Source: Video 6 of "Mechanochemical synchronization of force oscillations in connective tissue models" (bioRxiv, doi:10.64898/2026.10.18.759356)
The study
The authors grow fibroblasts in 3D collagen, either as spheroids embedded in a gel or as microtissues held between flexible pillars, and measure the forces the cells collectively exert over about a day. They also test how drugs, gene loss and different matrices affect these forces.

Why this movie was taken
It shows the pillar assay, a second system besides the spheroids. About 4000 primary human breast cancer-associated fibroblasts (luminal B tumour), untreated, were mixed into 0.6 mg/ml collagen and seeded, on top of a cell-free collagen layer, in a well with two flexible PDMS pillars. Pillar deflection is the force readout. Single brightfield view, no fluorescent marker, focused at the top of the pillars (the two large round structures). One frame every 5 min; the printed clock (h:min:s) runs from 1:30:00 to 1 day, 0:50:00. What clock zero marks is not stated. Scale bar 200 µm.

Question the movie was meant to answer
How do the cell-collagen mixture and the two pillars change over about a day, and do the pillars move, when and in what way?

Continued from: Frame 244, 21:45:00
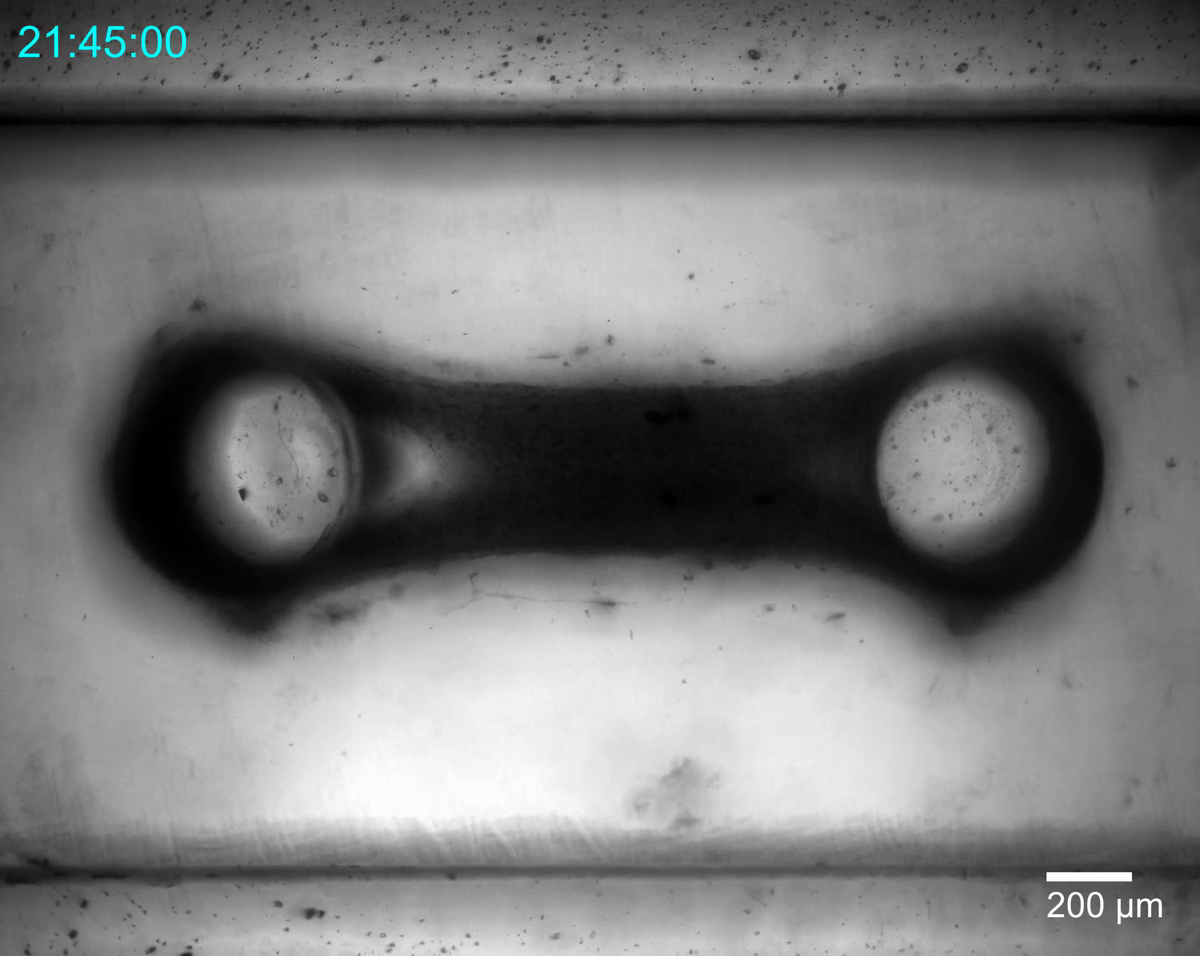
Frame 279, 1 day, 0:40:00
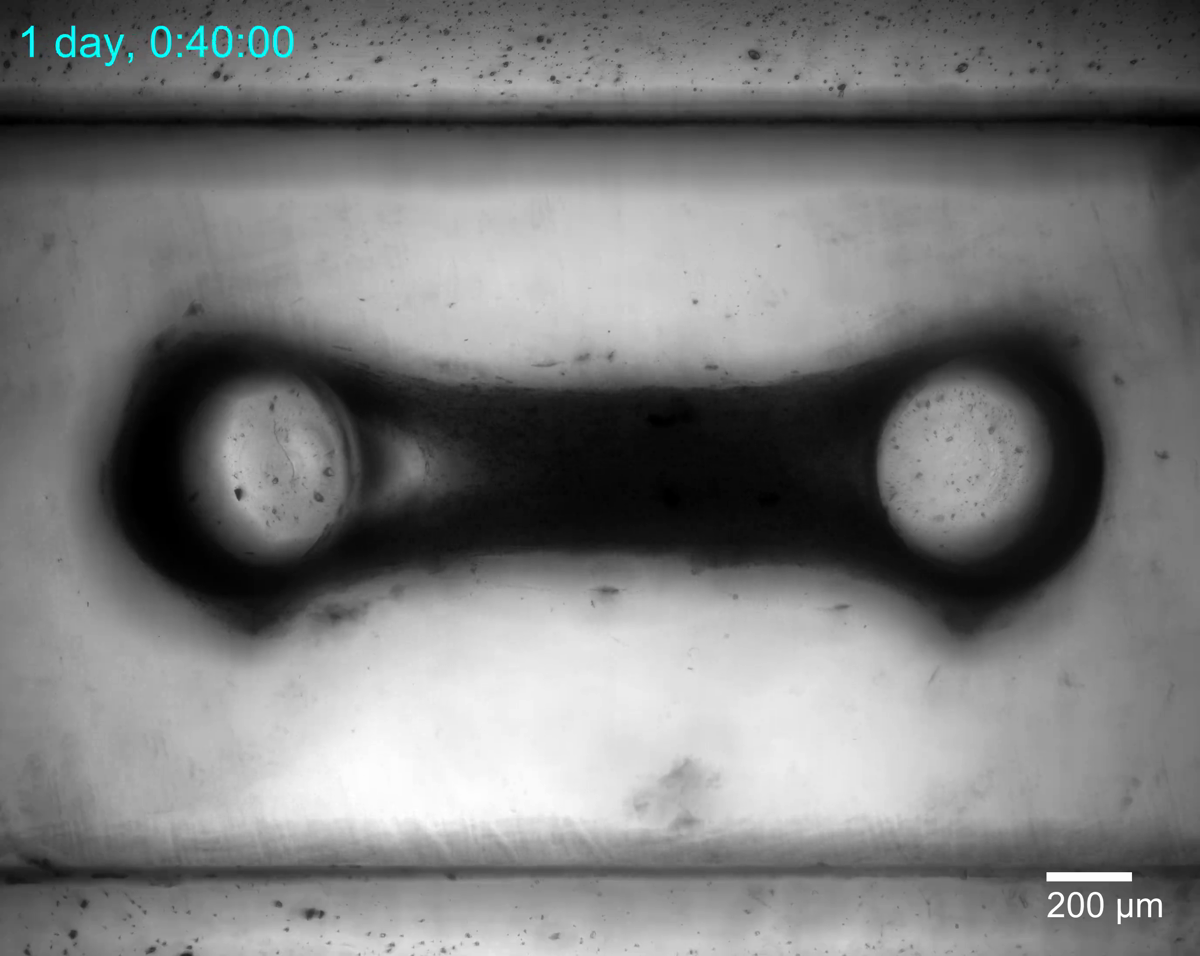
The fibroblasts' pull drops sharply again and recovers. At 23:45 both pillar tops spring outward within five minutes, the left by about 10 µm and the right by about 7 µm, and regain most of this by 23:55. A smaller release near 24:15, about 5 µm on the left, recovers within ten minutes. Like the release at 15:20, these are abrupt, shared by both pillars and reversible, which fits many cells losing and rebuilding actomyosin tension together rather than a tear. Lesser slips from 22:00 onward are only partly regained, so the left top ends about 9 µm and the right about 5 µm further out than at 21:45. Net tension has therefore eased somewhat, although the pillars stay strongly bent.

The band changes width by only 1 to 3%, embedded debris hardly moves, and the left gap persists with little closure, so the tissue's shape is nearly fixed even while its tension fluctuates.

Outside the band, collagen is probably still being drawn in: some outliers above, below and beyond the right end approach the tissue by about 30 to 50 µm. The long strand linked to the spindle cell fades from about 22:15, first next to the spindle, leaving a faint remnant. The spindle simply keeps drifting toward the rim, without evident recoil. A process may have retracted, or a thin collagen bundle may have slackened, broken or left focus.

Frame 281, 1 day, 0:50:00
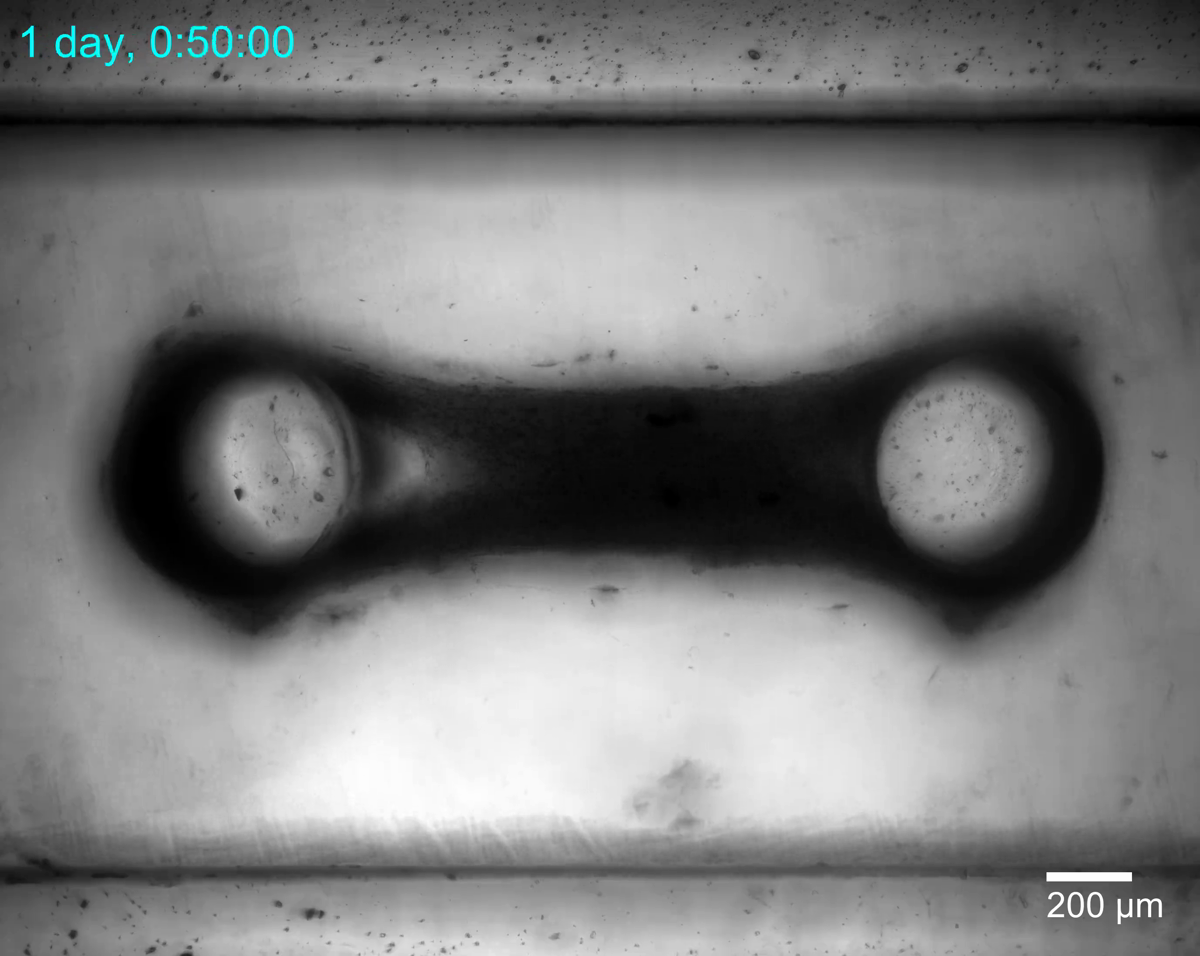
The fibroblasts end the movie still holding the pillars bent, with no measurable change in their net pull. Over these ten minutes, the marks on both pillar tops, the mid-span width, the embedded debris and the left gap all stay put. An interval this short cannot show slow drift, but it rules out a sudden tear or relaxation. Just outside the band, one small cell above the upper edge shifts perhaps 10 to 15 µm toward it, so the surrounding collagen is probably still being drawn in, or that cell is crawling.

Across the day, the tissue compacts first and bends the pillars soon after. Bending is fastest in the early hours and reaches a plateau by about 12 h. From then on the tension fluctuates by roughly a tenth: abrupt joint outward releases with recovery within 10 to 25 minutes, most clearly at 15:20 and 23:45, ride on slower sags and rises. The right pillar bends about 0.7 times as far as the left, both in the slow rise and in the sudden releases. A constant ratio fits two pillars sharing one axial tension but differing in effective stiffness or in the height at which they are gripped. The releases show that part of the bend depends on tension the tissue can drop and rebuild, probably actomyosin; remodelled collagen could hold some of the rest, and only releasing contractility would separate them.

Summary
Fibroblasts in a soft collagen network pull on its fibres, and the summed tension compacts the gel and bends the pillars that anchor it. At 1:30 thousands of separate cells form a loose, ragged sheet, roughly 1 mm wide at mid-span. Compaction comes first, mostly from about 1:50, and both pillars bend inward from about 2:10. Side attachments to the well fail at the right pillar by 3:00 and, more dramatically, at the left pillar by 4:10, with cells recoiling within one frame. The band then becomes a smooth, concave, axially aligned tissue, about 430 µm wide by 12:00 and 390 µm at the end. Bending slows and reaches a plateau at about 12 h. The plateau is not static: both pillars repeatedly spring outward together and are pulled back, on top of slower sags and rises, so tension fluctuates by about a tenth while most of the bend persists. Meanwhile the tissue darkens, its inner gaps later close partly or fully, and surrounding cells and matrix are drawn in.

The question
The movie answers this clearly for timing and direction, and partly for force. The pillar tops move toward each other along the tissue axis, gradually apart from small steps when side attachments tear. Marks on the left top move roughly 60 µm by 4:10 and 130 µm by 12:00; the right top moves about 40 and 90 µm. The outer rims barely shift early on, which indicates bending rather than sliding. After 12 h the tops stay within about 120 to 136 µm and 81 to 95 µm, but pulse. At 15:20 they jump outward by 12 and 9 µm in five minutes and recover in 20 to 25 minutes; at 23:45 by 10 and 7 µm, with most regained in 10 minutes; smaller releases occur around 13:30, 21:10, 22:00 and 24:15. Around 19:00 there is an inward swing and a larger return. The mixture narrows by about 60%, mostly before the plateau. Force values need pillar stiffness, five-minute sampling may miss or blunt brief pulses, and one untreated tissue cannot show variability or prove that actomyosin is responsible.

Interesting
The two pillars move in near-perfect opposition during the releases while the well walls stay still, so these are tension changes in the tissue, which I hold with high confidence. Fast loss and slower recovery suggest that many cells relax and contract again together. In a spheroid movie of such fibroblasts from the same study, the collagen also jumps outward briefly, about every 25 minutes, between spells of inward pulling; here the releases are rarer and irregular. In other cultures myofibroblast contraction cycles follow calcium oscillations, but those are weak and subcellular (PMC3653915), so what synchronises a whole tissue is open. Faster imaging with a calcium reporter and myosin inhibition would test it. The swing near 19:00 follows a disturbance of the view and may have been provoked.

When the left wall attachment tears between 4:05 and 4:10, the left pillar jumps about 10 µm inward; a smaller step accompanies the right-hand tear by 3:00. Side tethers may therefore mask the band's force. I am confident of the coincidence, less so of the cause. Laser-cutting tethers while tracking both pillars would test it.

Tissue shape changes after force levels off: the left gap closes from its tip and the right one disappears. Remodelling may continue without added axial force. Confidence is moderate, because focus affects the gaps. Collagen can store contraction after cells are removed, though in one scaffold model only after 14 days, not at 3 or 7 (PMC6498124), so most of the tension here is probably active. Confocal collagen imaging, then myosin inhibition or cell lysis late in culture, would test this.

Outlying cells converge from far away, yet two pass each other below the band around 20:00–20:45. Matrix transport probably carries most, while some crawl, perhaps along tension-aligned fibres. I am fairly sure that both occur, but fibre guidance is a guess. Beads in the outer collagen plus labelled nuclei and fibre imaging would test it.

